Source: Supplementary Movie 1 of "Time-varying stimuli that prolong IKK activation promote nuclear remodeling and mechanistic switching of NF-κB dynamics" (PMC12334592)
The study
The authors expose human U2OS osteosarcoma cells to constant or time-varying doses of the inflammatory cytokine IL-1, and follow an upstream signalling component (IKK) and a downstream transcription factor (NF-κB) in the same living cells, combining imaging with mathematical models.

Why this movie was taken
It illustrates the dual-reporter cell line. The cells are CRISPR-modified so that both fusions are expressed from their endogenous loci. Left panel: EGFP-NEMO, the regulatory subunit of IKK, used to report recruitment of IKK to receptor-associated protein assemblies. Right panel: mCherry-RelA, an NF-κB subunit, used to report where NF-κB is in the cell. Both panels are greyscale and show the same field, with two main cells. The supplement says the cells are exposed continuously to a saturating 1000 ng/mL IL-1. Imaged at 60x; the printed clock runs from 0 to 240 minutes over 61 frames, so about 4 min per frame. No scale bar; whether the EGFP panel is a z-projection is not stated.

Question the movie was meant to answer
How do the distributions of NEMO and RelA in the same cell behave over time under IL-1?

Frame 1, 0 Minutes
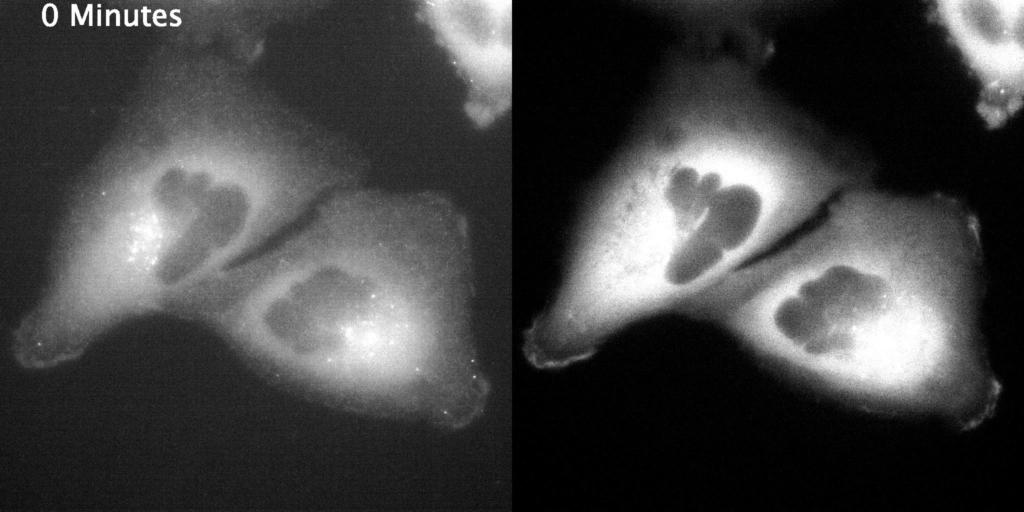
Each of these U2OS cells carries a signalling relay from cell surface to nucleus. From other work, IL-1 binding its receptor recruits MyD88, IRAKs and TRAF6, which build K63-linked and linear ubiquitin chains. NEMO binds those chains and concentrates IKK there, where TAK1 helps activate it. IKK then marks IκB for destruction, freeing RelA dimers to enter the nucleus, and they induce new IκBα that pulls RelA back out. Because both proteins are tagged at their own loci, the experiment can ask, cell by cell, how IKK recruitment into assemblies relates to RelA entry and exit while a saturating dose persists.

At clock 0 the relay looks at rest. RelA fills the cytoplasm and leaves both lobed nuclei dark, as expected while IκB masks its import signal and export outpaces import. NEMO is mostly diffuse in the cytoplasm, so most IKK is not gathered into assemblies. Both cells already have a clump of bright NEMO-channel spots beside the nucleus, with a few scattered outward. With RelA still cytoplasmic, and some faint specks in the RelA channel of the lower cell too, these are probably vesicles or autofluorescent lysosomes rather than active receptor complexes, so they set the baseline against which new spots should be judged.

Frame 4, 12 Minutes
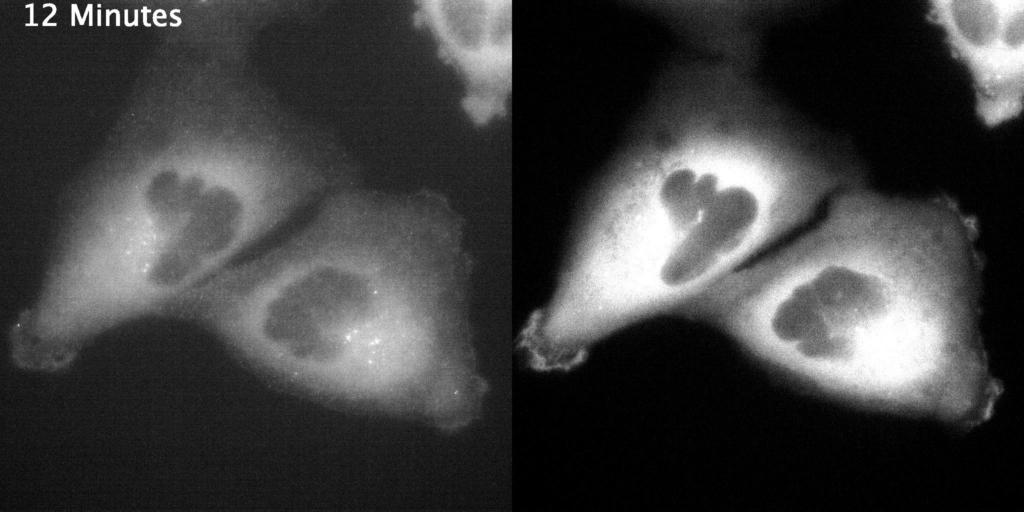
The relay has not visibly fired. RelA still fills the cytoplasm and both nuclei remain as dark as at the start, so IκB is presumably intact and still retaining it. NEMO also stays diffuse, with no sustained burst of new spots across either cell. In other work, saturating IL-1 gathers NEMO into puncta within roughly 5 to 15 minutes, before RelA enters, so the ligand probably reached these cells later than clock 0, perhaps after a few baseline frames. A slow response is possible but less likely at this dose.

The pre-existing spots beside each nucleus are as clear at 4 as at 0, then become fewer and fainter by 12, while the diffuse NEMO signal dims only slightly. Bleaching of autofluorescent lysosomes, movement of vesicles out of the focal plane and slight defocus at 12 could each contribute, so the loss alone does not identify them. None behaves like a growing IKK assembly.

Meanwhile the upper cell's tapered end spreads into a ruffled margin. Unstimulated U2OS cells ruffle too, so this is probably ordinary actin-driven motility, not evidence of IL-1 signalling.

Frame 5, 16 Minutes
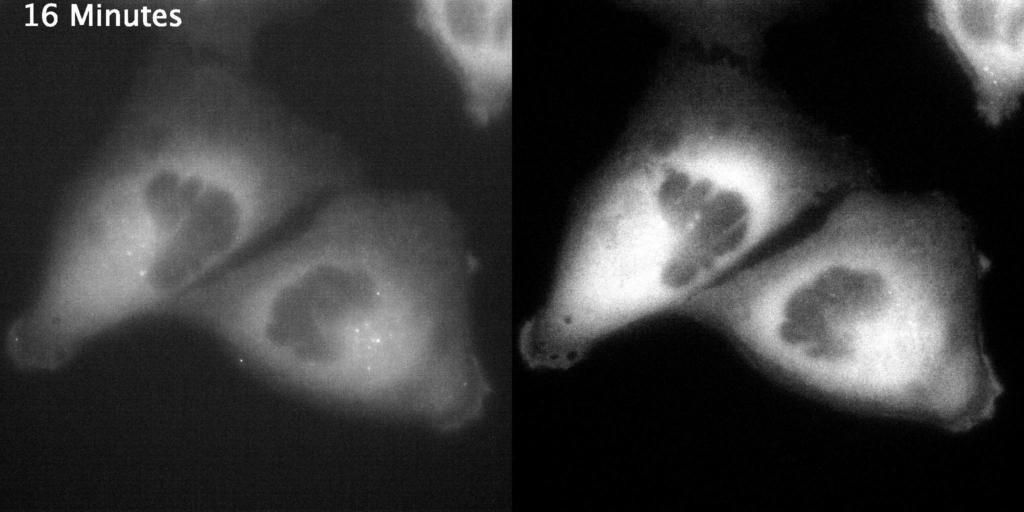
The NF-κB relay still looks at rest. RelA remains excluded from both nuclei, and NEMO stays diffuse, with only the familiar juxtanuclear spots and no new field of puncta, so IKK is probably not yet being recruited in bulk. RelA streaks across the upper nucleus most likely mark cytoplasm-filled folds of the nuclear envelope rather than import. The focal plane has probably shifted, so small changes in spot number or nuclear outline carry little weight.

The cell edges did change. The upper cell's ruffled tip smooths out, and several round, RelA-free holes appear just behind it. They are probably macropinosomes, formed when ruffles fold back and trap medium, since cytosolic proteins cannot enter them; the largest also faintly excludes NEMO. The lower cell loses most of its ruffles on the outer side, keeping a small protrusion. Adding IL-1 medium at about this time could disturb both focus and edges, but that is a guess; spontaneous ruffle turnover would also fit.

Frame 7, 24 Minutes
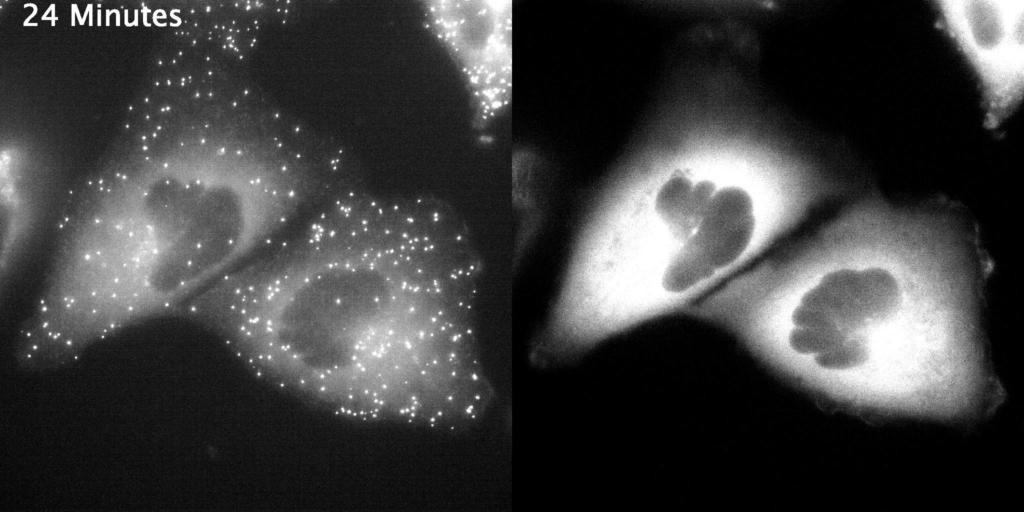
The upstream half of the relay has now fired. NEMO gathers into sparse puncta by clock 20 and into dense fields of them by 24, in both main cells and the neighbour at the upper right. This near-synchrony supports ligand arriving shortly before clock 20, as guessed earlier. Unlike the baseline juxtanuclear spots, these puncta reach the thin cell margins and also overlie the nuclei, which fits assemblies at the plasma membrane above or below them. Each is probably a receptor complex whose growing ubiquitin chains capture many IKK complexes. The lower cell forms more than the upper, perhaps because it has more available receptors, and much NEMO remains diffuse.

RelA is still excluded from both nuclei at 24, so IKK recruitment precedes detectable entry; IκB must still be phosphorylated, ubiquitinated and degraded. The RelA image at 20 appears to repeat that at 16, so it cannot refine this delay. The upper cell's tip has also narrowed, and its vacuole-like holes are no longer visible.

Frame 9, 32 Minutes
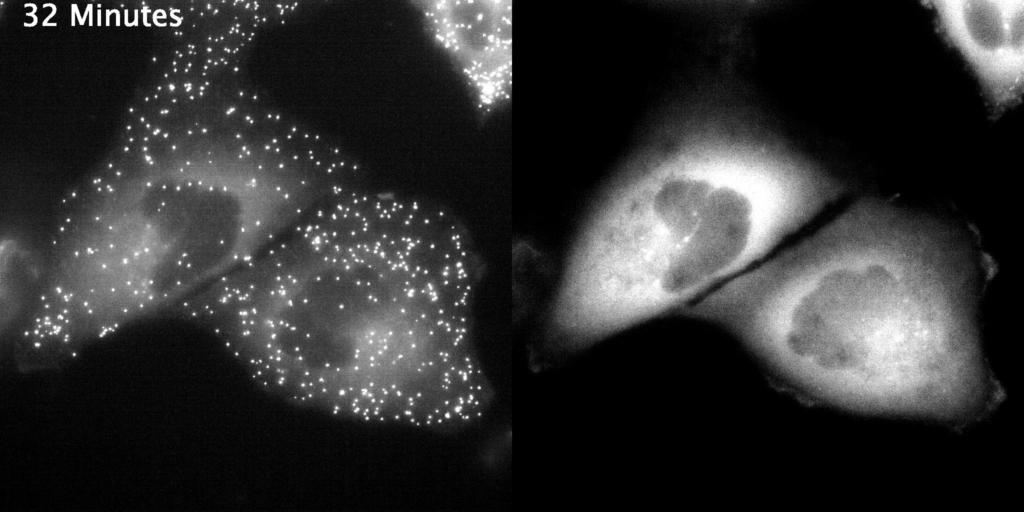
The relay has now reached its downstream step: RelA is entering the nuclei. By 32 both nuclei brighten while the surrounding cytoplasm dims, as expected if active IKK has triggered enough IκB destruction for RelA import to outpace export. Focus change or bleaching may add to the cytoplasmic loss, but neither readily explains the nuclear gain, and NEMO stays largely excluded from the same nuclei. The lower cell leads, its nucleus nearing cytoplasmic levels while the upper one remains clearly darker. It also has more NEMO puncta, so stronger IKK recruitment may drive faster release, though two cells cannot establish that.

Upstream, NEMO puncta keep multiplying through 28 and 32 as diffuse NEMO falls, consistent with continuing capture from the cytosol, plus some bleaching. RelA at 28 appears to repeat 24, so entry became visible between 24 and 32, roughly 4 to 12 minutes after the first puncta. The juxtanuclear RelA-channel specks in the lower cell are probably vesicles unmasked as cytoplasmic RelA drops.

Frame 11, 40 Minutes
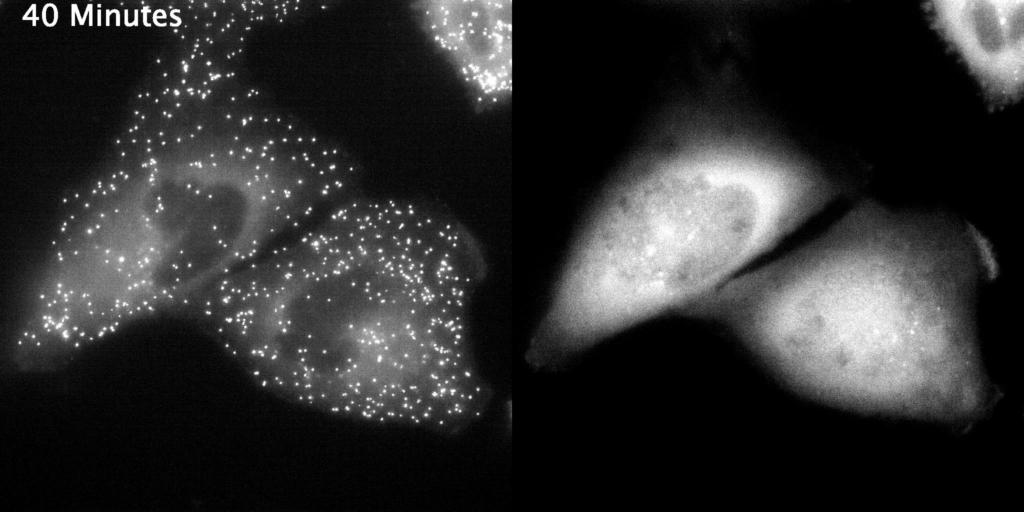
RelA import is now clearly outrunning export in both main cells. The lower nucleus has filled to at least the level of the cytoplasm around it, so its outline is nearly lost, while RelA thins toward the cell edge. The upper nucleus follows one step behind, still bordered by a brighter cytoplasmic crescent. NEMO remains depleted over both nuclei, so RelA is moving selectively. The small dark patches left inside are probably nucleoli.

RelA at 36 repeats 32, and with the earlier repeats this suggests it was imaged only every 8 minutes, so the entry rate is only coarsely resolved.

NEMO puncta stay dense but no longer clearly multiply, suggesting that new assembly is slowing or is balanced by loss, while existing assemblies probably keep IKK active. The upper-right neighbour, although rich in puncta, still has nuclei or nuclear lobes darker than its cytoplasm, which weakens my suggestion that puncta number alone sets entry speed; IκB and RelA levels may matter too.

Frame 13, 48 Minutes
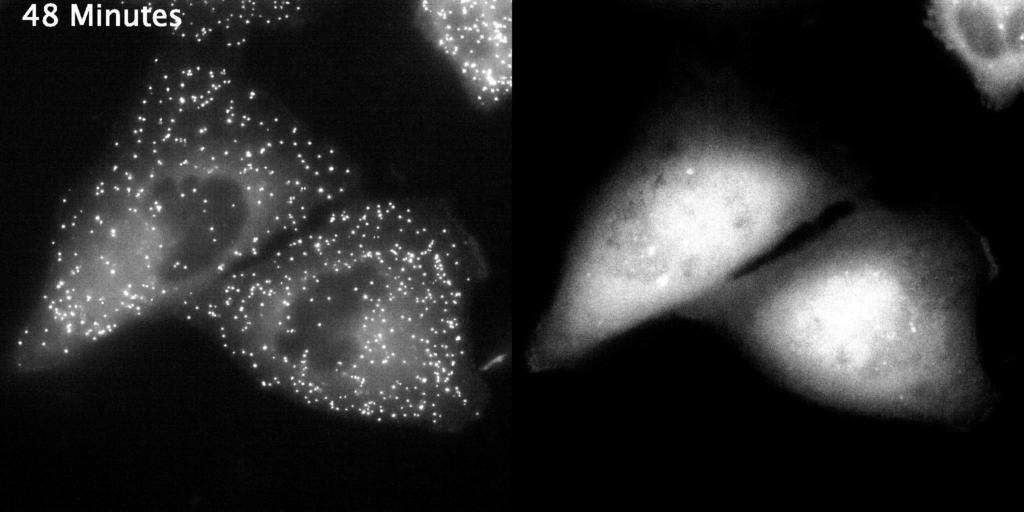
RelA has become predominantly nuclear in both main cells. The lower nucleus, only modestly above its surroundings at 40, now holds about one and a half times the signal around it while the periphery dims. Net movement into the nucleus therefore continues up its concentration gradient, probably because importins keep loading IκB-free dimers and DNA binding helps retain them. The upper nucleus, level with its cytoplasm at 40, has also passed it, at roughly 1.2 to 1.3 times, and its bright perinuclear crescent has gone. It therefore lags the lower nucleus by less than about 8 minutes. Few nuclear pixels are saturated yet, so both excesses are real. RelA at 44 repeats 40, supporting 8-minute sampling.

NEMO remains excluded from both nuclei, and its puncta stay dense, with no clear net change. About 28 minutes after the first puncta, IKK assemblies thus persist while their downstream effect is still building, and renewed IκBα is not yet visibly winning. The upper-right neighbour still has darker nuclear lobes but its cytoplasmic RelA has dimmed, so late entry remains possible.

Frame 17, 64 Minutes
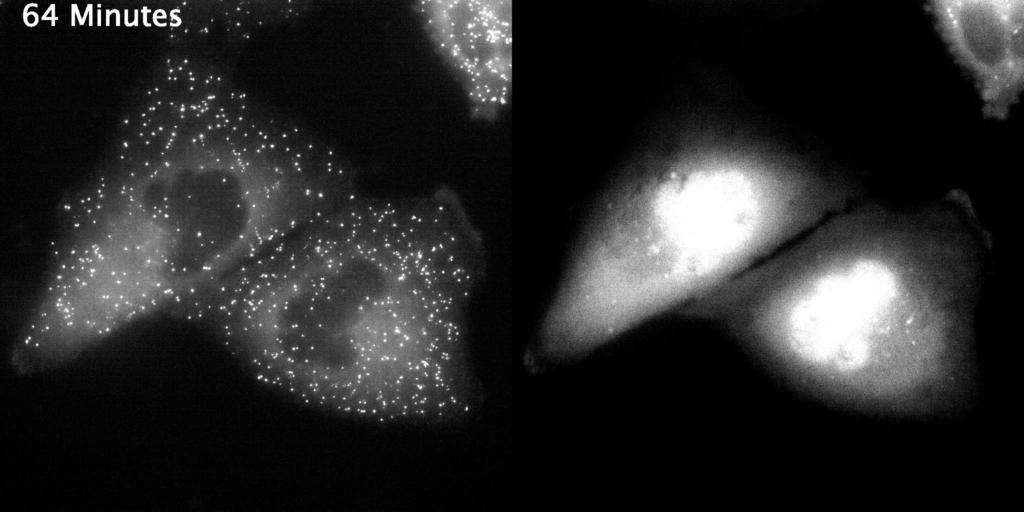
Both main cells now hold most of their RelA in the nucleus, so import and nuclear retention still outweigh export. The upper cell's excess, modest at 48, is clear by 56 and its nucleus sharply outlined by 64, while cytoplasmic RelA falls further. The upper cell therefore responded slightly later than the lower, but just as decisively. Much of each nucleus is now saturated in the image, so a peak or early IκBα-driven export could be hidden; the still-falling cytoplasmic RelA argues against substantial export yet.

Upstream, NEMO puncta become smaller and dimmer, losing roughly a quarter of their summed brightness between 48 and 64, while their number hardly changes and diffuse NEMO stays level. Each assembly is therefore probably shedding IKK before whole assemblies vanish, perhaps as deubiquitinases trim their chains, though bleaching or focus could contribute. RelA accumulation can thus continue as recruitment passes its maximum.

The upper-right neighbour's nucleus stays dark despite many puncta, so my suggestion of late entry is not supported so far.

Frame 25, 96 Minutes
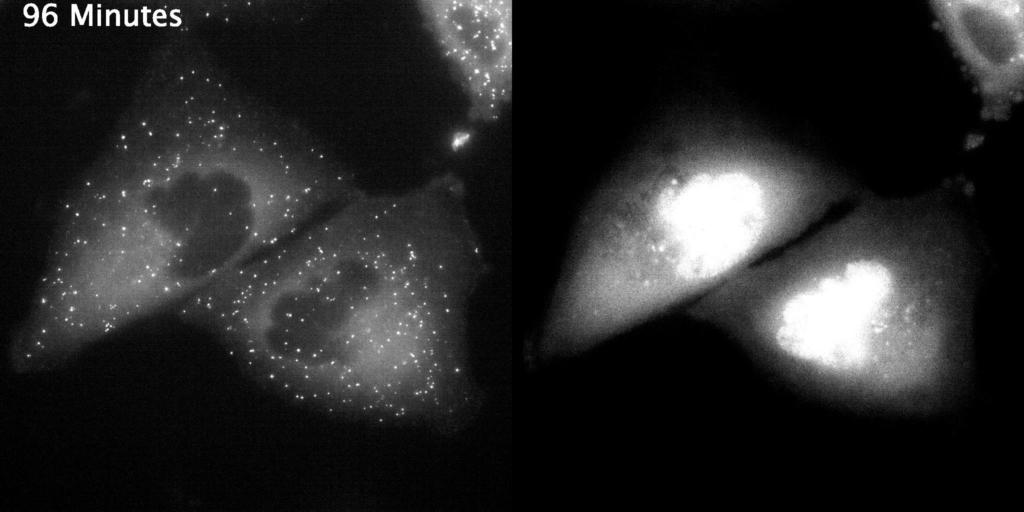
IKK is leaving its assemblies even though IL-1 is reported to remain saturating. The number of NEMO puncta holds until about 68, then falls from about 72 onward in both main cells, reaching roughly half by 96: about 115 remain of some 220 in the upper cell and about 155 of some 270 in the lower. The survivors are also dimmer, and the lower cell's margin beside the neighbour is nearly cleared. Diffuse NEMO stays almost level in the lower cell and falls only modestly in parts of the upper, which favours release into the cytosol over bleaching alone. Deubiquitinases are probably dismantling the chains while receptor complexes are internalised or desensitised, so lost assemblies are not replaced as fast as they disappear.

RelA has not visibly followed. Both nuclei remain saturated and sharply outlined, with no clear refilling of the cytoplasm, so export is not yet visibly winning about 75 minutes after the first puncta. Remaining IKK may still destroy newly made IκBα, but saturation could hide a partial nuclear fall.

The upper-right neighbour still keeps RelA out of its nucleus. Its edge carries small rounded buds, as it has since clock 0; it may be stressed, which could explain its uncoupled response.

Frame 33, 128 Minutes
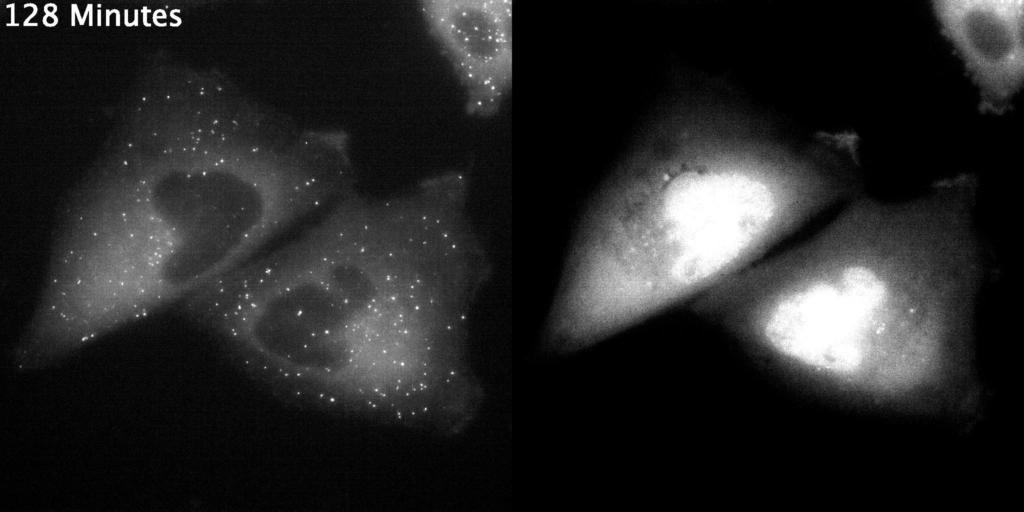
IKK assemblies keep disappearing, but more slowly, and RelA has probably passed its nuclear peak. NEMO puncta fall by about a third, to roughly 85 in the upper cell and 100 in the lower, and grow dimmer, while diffuse NEMO stays visible. The survivors could be slowly decaying complexes or a low rate of new assembly under continued IL-1; this movie does not separate these.

Both nuclei still hold far more RelA than their cytoplasm, but their saturated area starts to shrink after about 100 and by 128 has lost roughly a quarter to a third of its extent. Grey texture and darker patches, probably nucleoli, show through, and the upper cell's thick cytoplasm brightens slightly from about 112. The parallel change in both cells would fit resynthesised IκBα beginning to carry RelA out as IKK activity wanes; focus or bleaching could explain part of the nuclear loss but not the cytoplasmic gain.

The upper cell extends a new ruffle beside its neighbour from about 116 onward, probably ordinary motility. The upper-right cell's edge swells briefly into larger, bleb-like lobes around 112, then smooths partly; its nucleus still excludes RelA.

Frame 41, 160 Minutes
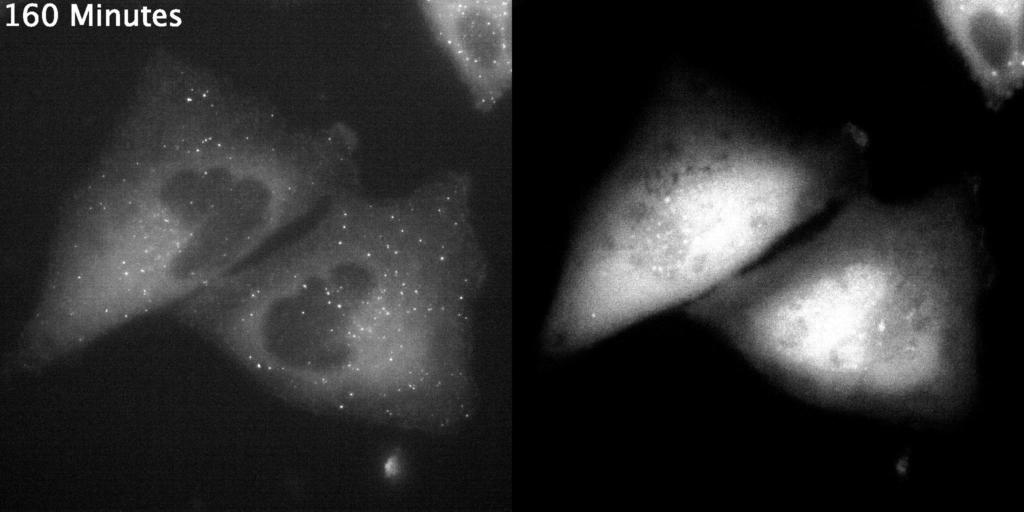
RelA is now leaving both nuclei, so export has overtaken import. The nuclei lose their remaining saturation gradually and the surrounding cytoplasm refills, most clearly from 144 onward. By 160 the upper nucleus is only about a quarter brighter than the thick cytoplasm beside it, so their border blurs, while the lower one still holds about one and a half times its surroundings. Bleaching cannot explain the cytoplasmic gain, and NEMO still outlines both nuclei as dark, so neither focus nor a leaky envelope readily accounts for the redistribution. This supports the turn suspected at 128: resynthesised IκBα probably binds nuclear RelA, strips it from DNA and carries it out.

NEMO puncta thin and dim further, especially in the upper cell, although about 50 remain there and nearly 80 in the lower. With fewer assemblies activating IKK, new IκBα should survive longer. The upper cell, which filled slightly later, has emptied slightly further and has fewer puncta, consistent with that link but not proof of it. Reported IL-1 is still saturating, so the shutdown probably lies within the cells.

The upper-right neighbour's nucleus remains RelA-poor.

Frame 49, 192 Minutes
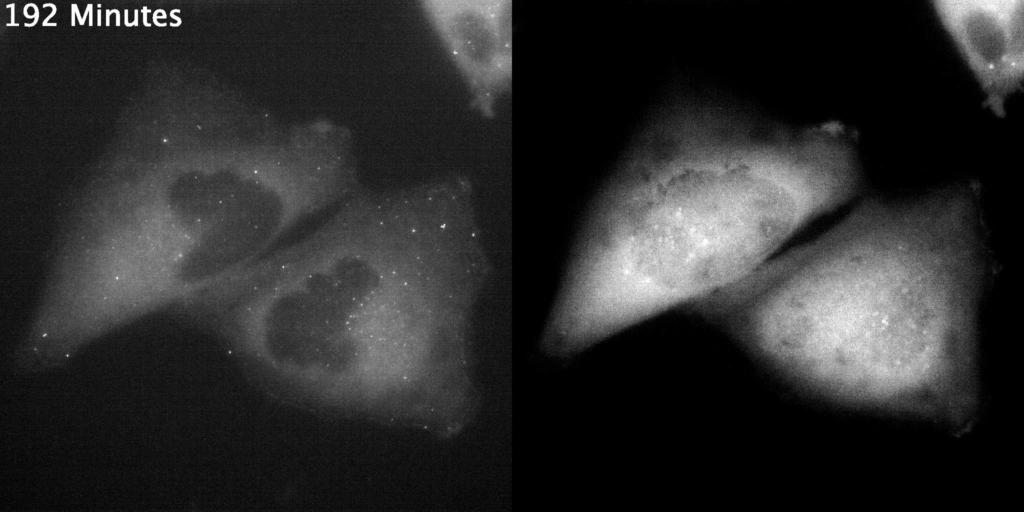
RelA export keeps outrunning import, and the upper cell is reaching the balance point. Its nucleus merges with the thick cytoplasm beside it by about 176 and shows as slightly darker than that cytoplasm by 184 to 192. The lower nucleus loses its excess at a similar pace but still holds about a fifth to a quarter more RelA than the perinuclear cytoplasm at 192. The upper cell, which filled slightly later, thus stays a little ahead in emptying. Resynthesised IκBα is probably still carrying RelA out. Bleaching may dim both compartments, but cannot by itself reverse the upper cell's gradient. Neither nucleus is as RelA-poor as at clock 0, so some import probably continues.

NEMO puncta fall to a handful in the upper cell and a sparse scatter in the lower. Many of the lower cell's survivors cluster beside the nucleus, near RelA-channel specks, so some may be vesicles like those at baseline rather than active IKK assemblies. No new burst appears despite the reported continuing IL-1, supporting desensitisation within the cells. The upper-right neighbour also loses puncta, while its nucleus still excludes RelA.

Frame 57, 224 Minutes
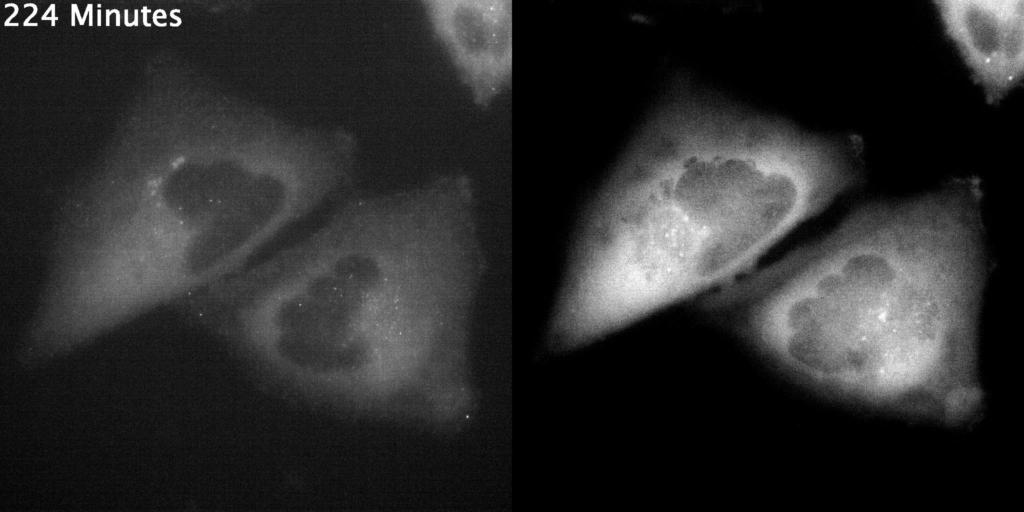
Export has now carried RelA past the balance point in both cells, so NF-κB is mostly cytoplasmic again. The upper nucleus darkens steadily inside a bright rim, while the lower one still blends with its cytoplasm at 204. The lower nucleus's lobes begin to show as darker by 208 and are sharply outlined by 220 to 224, so it repeats the upper cell's reversal only about 10 to 20 minutes later. Resynthesised IκBα has probably rebuilt enough complexes to hold RelA outside, yet both nuclei are less sharply depleted relative to their cytoplasm than at clock 0, so some RelA probably still cycles through them.

Dispersed NEMO puncta almost vanish, with no second wave despite the reported continuing IL-1. A new NEMO-rich arc does appear along the upper nucleus's edge at 208 and splits by 216 to 224 into two patches. These overlap small RelA-poor pockets, a kind already seen at the nuclear rim well before the arc, so NEMO may be gathering on a compartment that excludes cytosol rather than on receptors. In other work NEMO also collects on ubiquitin-coated protein aggregates bound for autophagy (PMC10730909); a ubiquitin-marked vacuole or aggregate is therefore possible, but this is a guess. RelA shows no accompanying re-entry.

